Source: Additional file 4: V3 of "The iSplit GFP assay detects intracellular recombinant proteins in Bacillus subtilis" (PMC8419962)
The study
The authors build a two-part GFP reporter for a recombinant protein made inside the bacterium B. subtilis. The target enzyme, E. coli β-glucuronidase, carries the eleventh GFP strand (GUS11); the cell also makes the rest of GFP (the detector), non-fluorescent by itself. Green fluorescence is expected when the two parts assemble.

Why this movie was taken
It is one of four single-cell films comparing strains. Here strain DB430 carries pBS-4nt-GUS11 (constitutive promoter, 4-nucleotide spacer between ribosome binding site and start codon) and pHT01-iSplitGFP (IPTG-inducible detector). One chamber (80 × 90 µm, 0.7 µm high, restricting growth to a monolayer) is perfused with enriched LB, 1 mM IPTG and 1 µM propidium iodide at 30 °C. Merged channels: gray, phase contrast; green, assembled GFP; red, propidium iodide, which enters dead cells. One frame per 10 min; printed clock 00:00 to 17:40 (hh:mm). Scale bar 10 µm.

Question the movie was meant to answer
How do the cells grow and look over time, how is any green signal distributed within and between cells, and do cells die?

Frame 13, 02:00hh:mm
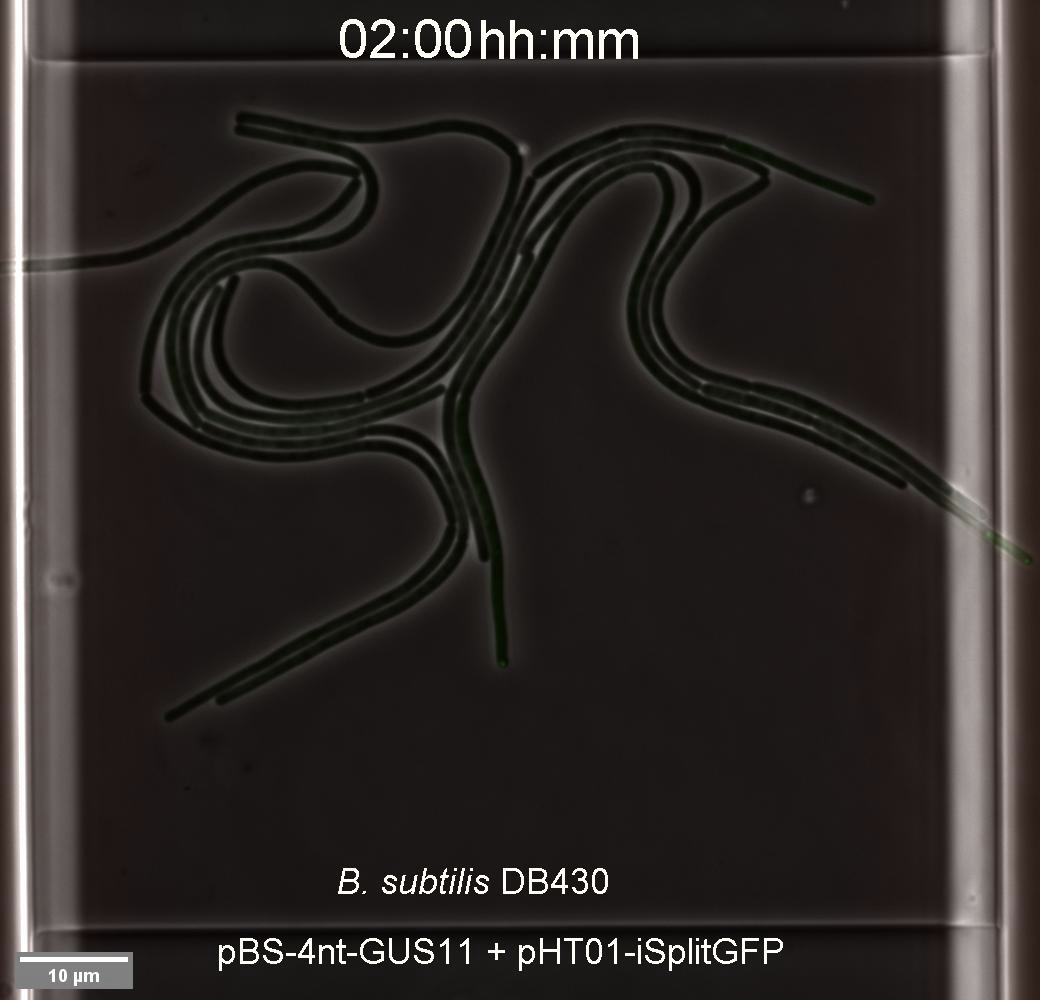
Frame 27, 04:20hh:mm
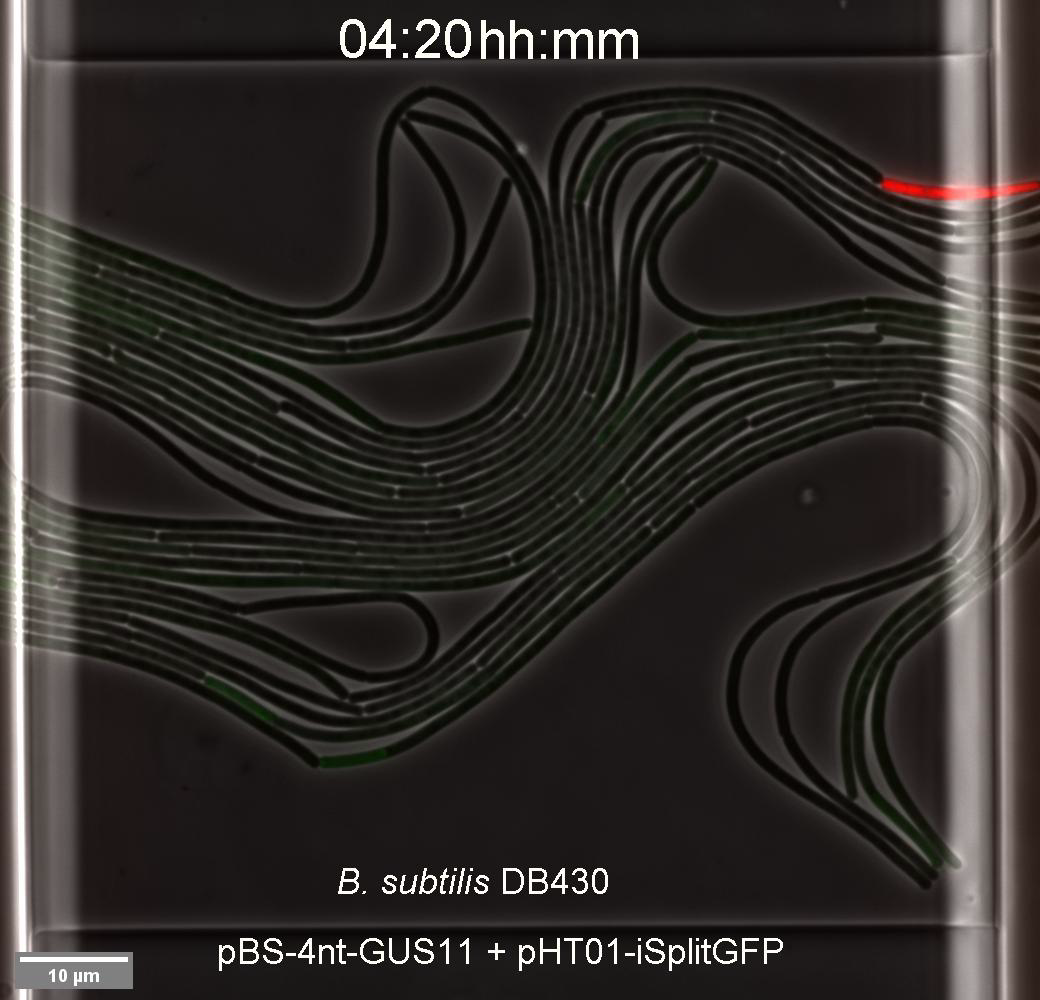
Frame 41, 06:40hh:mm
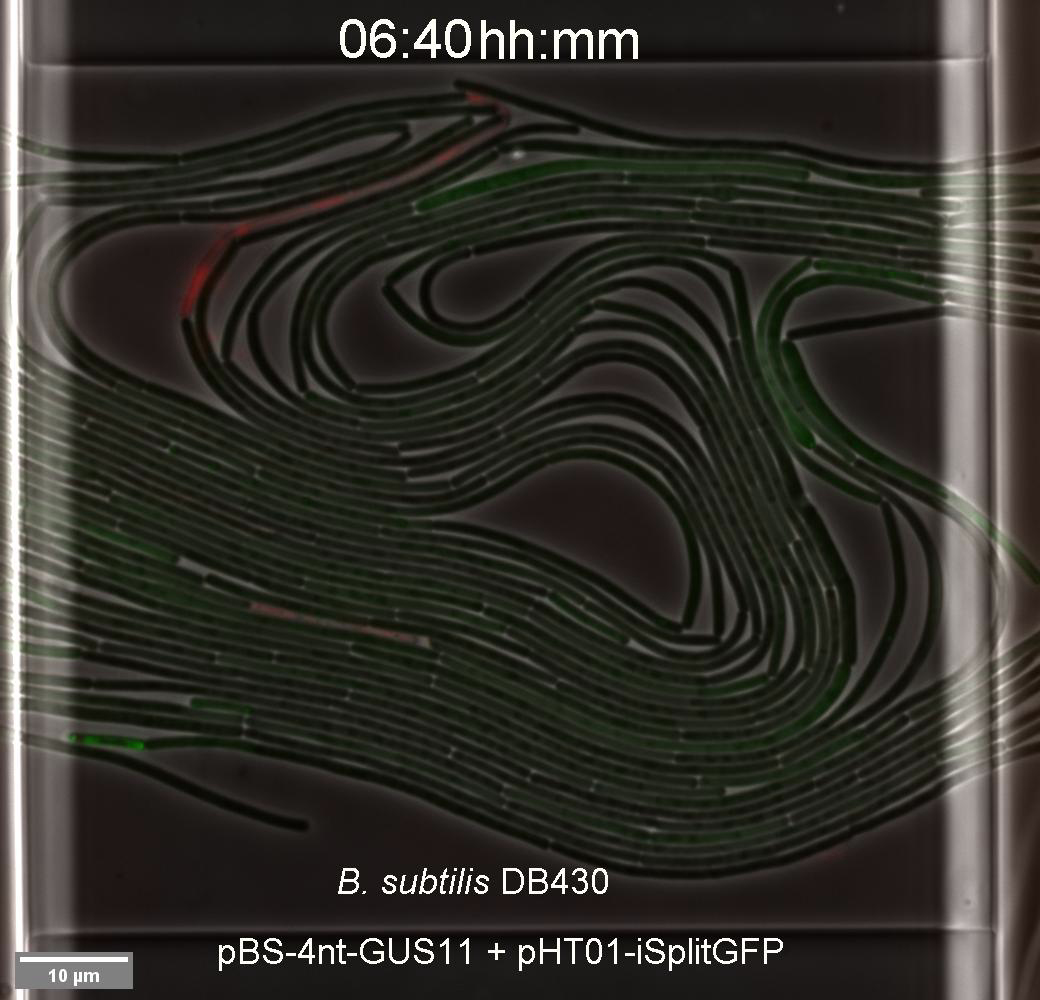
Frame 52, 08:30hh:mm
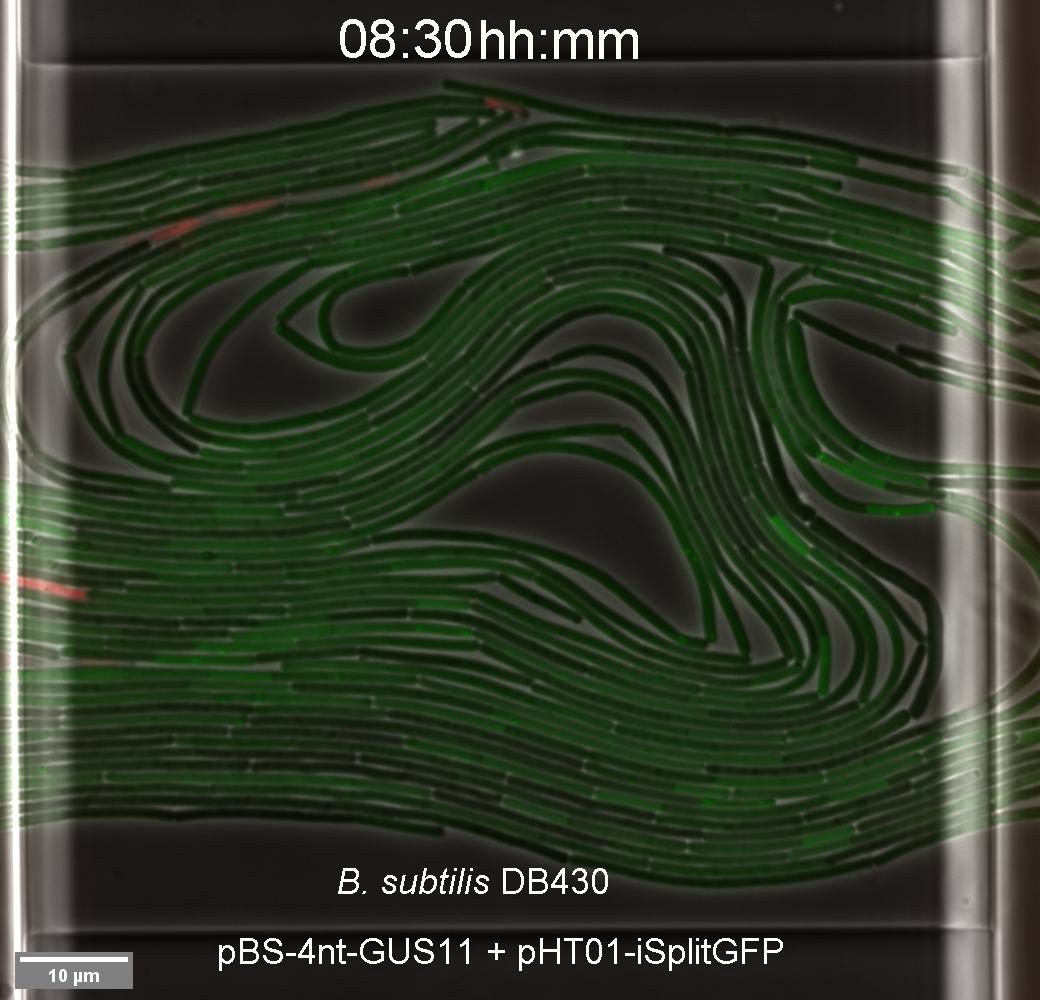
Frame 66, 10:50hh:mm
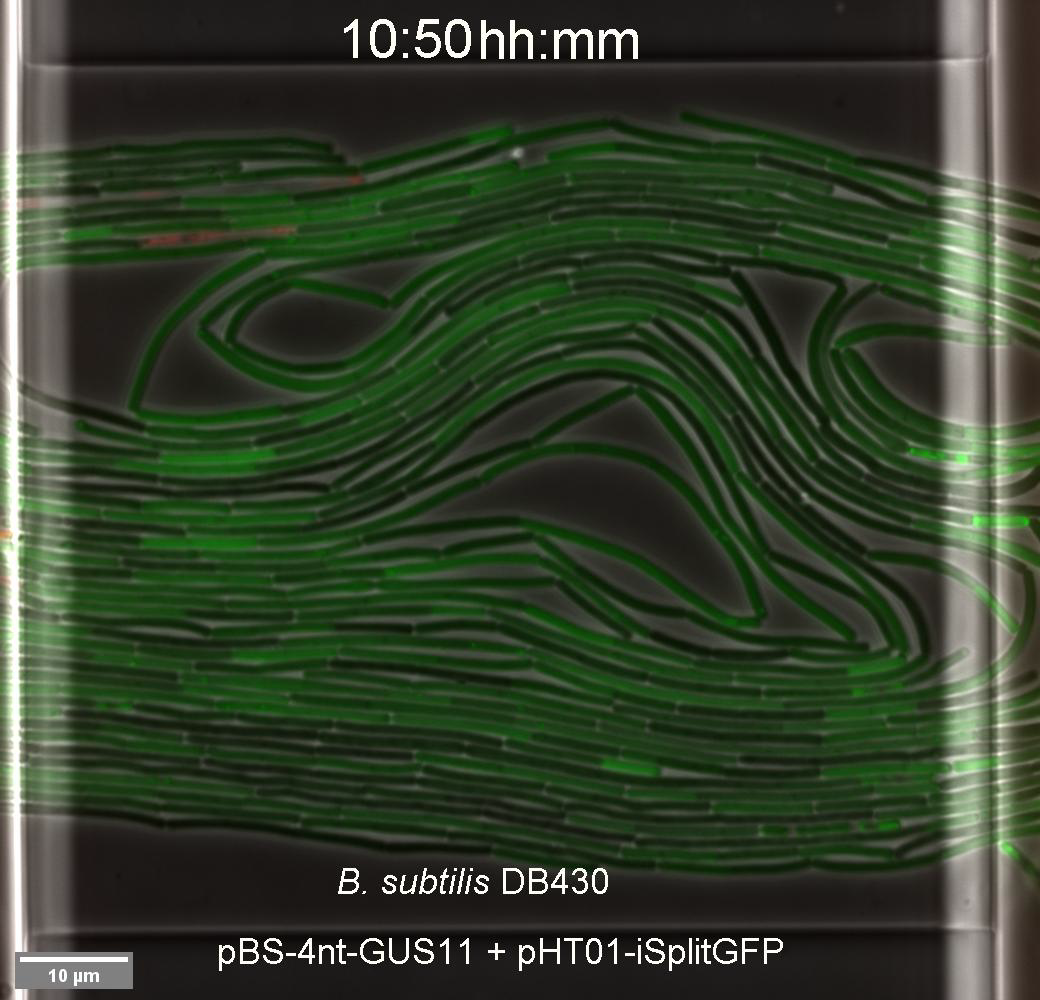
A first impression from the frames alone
Population-wide GFP rise begins while chains still grow, more than six hours after IPTG, and precedes a near-synchronous stall. Seen: GFP stays faint for hours, brightens from about 06:00, rises steeply between 06:30 and 07:20, and movement collapses only by 07:30. Inference: reduced dilution cannot start the rise, so synthesis, assembly or maturation accelerates across unrelated chains. Direct IPTG induction should have acted earlier. A shared physiological switch (transition-state promoter activity, metabolic or oxygen change, protease decline) fits, and the stall may be its consequence or a parallel outcome.

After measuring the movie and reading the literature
Chains turn green around a growth slowdown
In this one chamber all the bacterial chains turn green together from about six and a half hours in, while they are still elongating but probably already slower than before, so less dilution by growth may explain part of the brightening and a brief extra burst of GFP formation may explain the rest.

What cannot be decided comes first. Cause needs separate promoter reporters, raw images and a slowed sfGFP control; none exists here. The claim that elongation fell before the steep rise holds in one of two reporter films, by one of two methods.

The green rise is real. Signal over the chains stays at 5-6 units until 05:30, creeps to 7.4 by 06:10, climbs steeply from about 06:30 and is fastest at 07:10. It appears across the chamber while backgrounds do not step, so exposure changes are ruled out. Movement collapses between 07:20 and 07:40.

The reader inferred that reduced dilution cannot start the rise. Movement is a poor guide to growth because buckling chains move in bursts, so I measured stretch along chains between matched landmarks, tested on known stretches. Chains lengthened 7-12% per frame at 05:00-06:10, about 4% at 06:20-06:40, 5-6% at 06:40-07:10, then nearly stopped. That is a drop of about 60% just before the steep rise, which the reader named as refuting. Three results count against leaning on it: optical flow shows no drop at 06:20, elongation partly recovers while green steepens, and the early creep precedes it.

Lost dilution probably does not account for everything. With constant formation and the measured elongation, green should reach about 10 at 07:20; it reached 17.4. A hidden display floor narrows the gap and a very large one removes it. Haze around dim cells argues against a large floor. A short burst is likely but unproven, and was computed for this film only.

The 8nt film also brightens from about 05:50 and nearly stops at 08:10-08:40. Its elongation is steady during the first part of the rise and too noisy earlier to date a slowdown. The sfGFP film keeps elongating and shows no comparable step in those hours. The empty-vector film elongates slowly at times without turning green, so slowing is not specific to reporter strains. sfGFP is bright from frame 1, so late IPTG action is improbable.

The paper describes only end-points in the chambers. Its bulk curves rise from about 5 h, yet 4nt stays almost dark. Accumulation of slow-forming fluorescence when division slows is known for another reporter. I rate this a new case of a known kind.

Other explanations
1. Reader's account, synthesis, assembly or maturation accelerates before growth changes: about 0.3. For: the creep from 05:40, no flow drop at 06:20, recovery of elongation during the rise, V4 rising at steady 0.05-0.06. Against: the validated landmark drop at 06:20.

2. Slow split-GFP assembly or maturation, so signal appears only when growth slows: about 0.35 as part of the mechanism. For: sfGFP is bright from frame 1. Against: untestable here, since the sfGFP film keeps elongating through frame 100.

3. Delayed IPTG action: about 0.05. The sfGFP film reads 60 at frame 1, so Pgrac was on there; inferred, not shown, for this strain. The methods passage does not say when IPTG was first added.

4. Medium, perfusion or crowding change causes both: about 0.3, compatible with the best account. The reporter chambers stall about 50 min apart; the empty-vector film also elongates slowly at times (0.03-0.065 at 06:30-08:00, 0.014 near 17:00), so slowing is not specific to the reporter strains. Flow was not recorded.

5. Exposure or display change: under 0.03.

6. Reporter burden causes the stall: about 0.15. For: both reporter films stall. Against: equally bright sfGFP does not in the same hours, and V4 stalls later at much higher green.

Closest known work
Nearest opened: PMC8291646 (passages), where a slow-folding DsRed accumulates once bacteria stop dividing because folding outlasts dilution. Same principle; different reporter and organisms, and not a perfused monolayer. PMC8419962 (source, opened): bulk rise from about 5 h; no chamber kinetics, 4nt almost flat. PMC6117926 (passages): IPTG-induced sfGFP heterogeneity in B. subtilis through growth phases; no chamber elongation, no split GFP. PMC10559633 (passages): in vivo split GFP in B. subtilis for secretion; passages found do not describe a rise linked to slowdown. Abstract only: PMC2377270 (GFP dilution by division in E. coli), PMC3640066 (single-cell growth across a diauxic shift). Left as new: the timing of green relative to elongation in these split-GFP chambers, and the possible short burst.

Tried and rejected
Frame difference as growth measure: tracks buckling and pushing. Optical flow: not validated on known stretches and shows no 06:20 drop; reported as contrary evidence. First landmark matcher: too few pairs in most fast frames, 0.029 and 0.083 at frames 39 and 41; replaced and validated. V4 elongation before 05:50: 0.046+-0.018 and 0.084+-0.028, too noisy to date a slowdown. Main film before 04:50: blocks of 43 pairs, 0.18 and 0.08. Illumination change: rejected. Front from the channels: none seen in tile maps. Large display floor: unlikely, not excluded; a 20-unit floor fits 07:20 better but overshoots 08:50 (36.7 against 26.1). Late sfGFP rise to about 97 near the end: elongation not measured there.

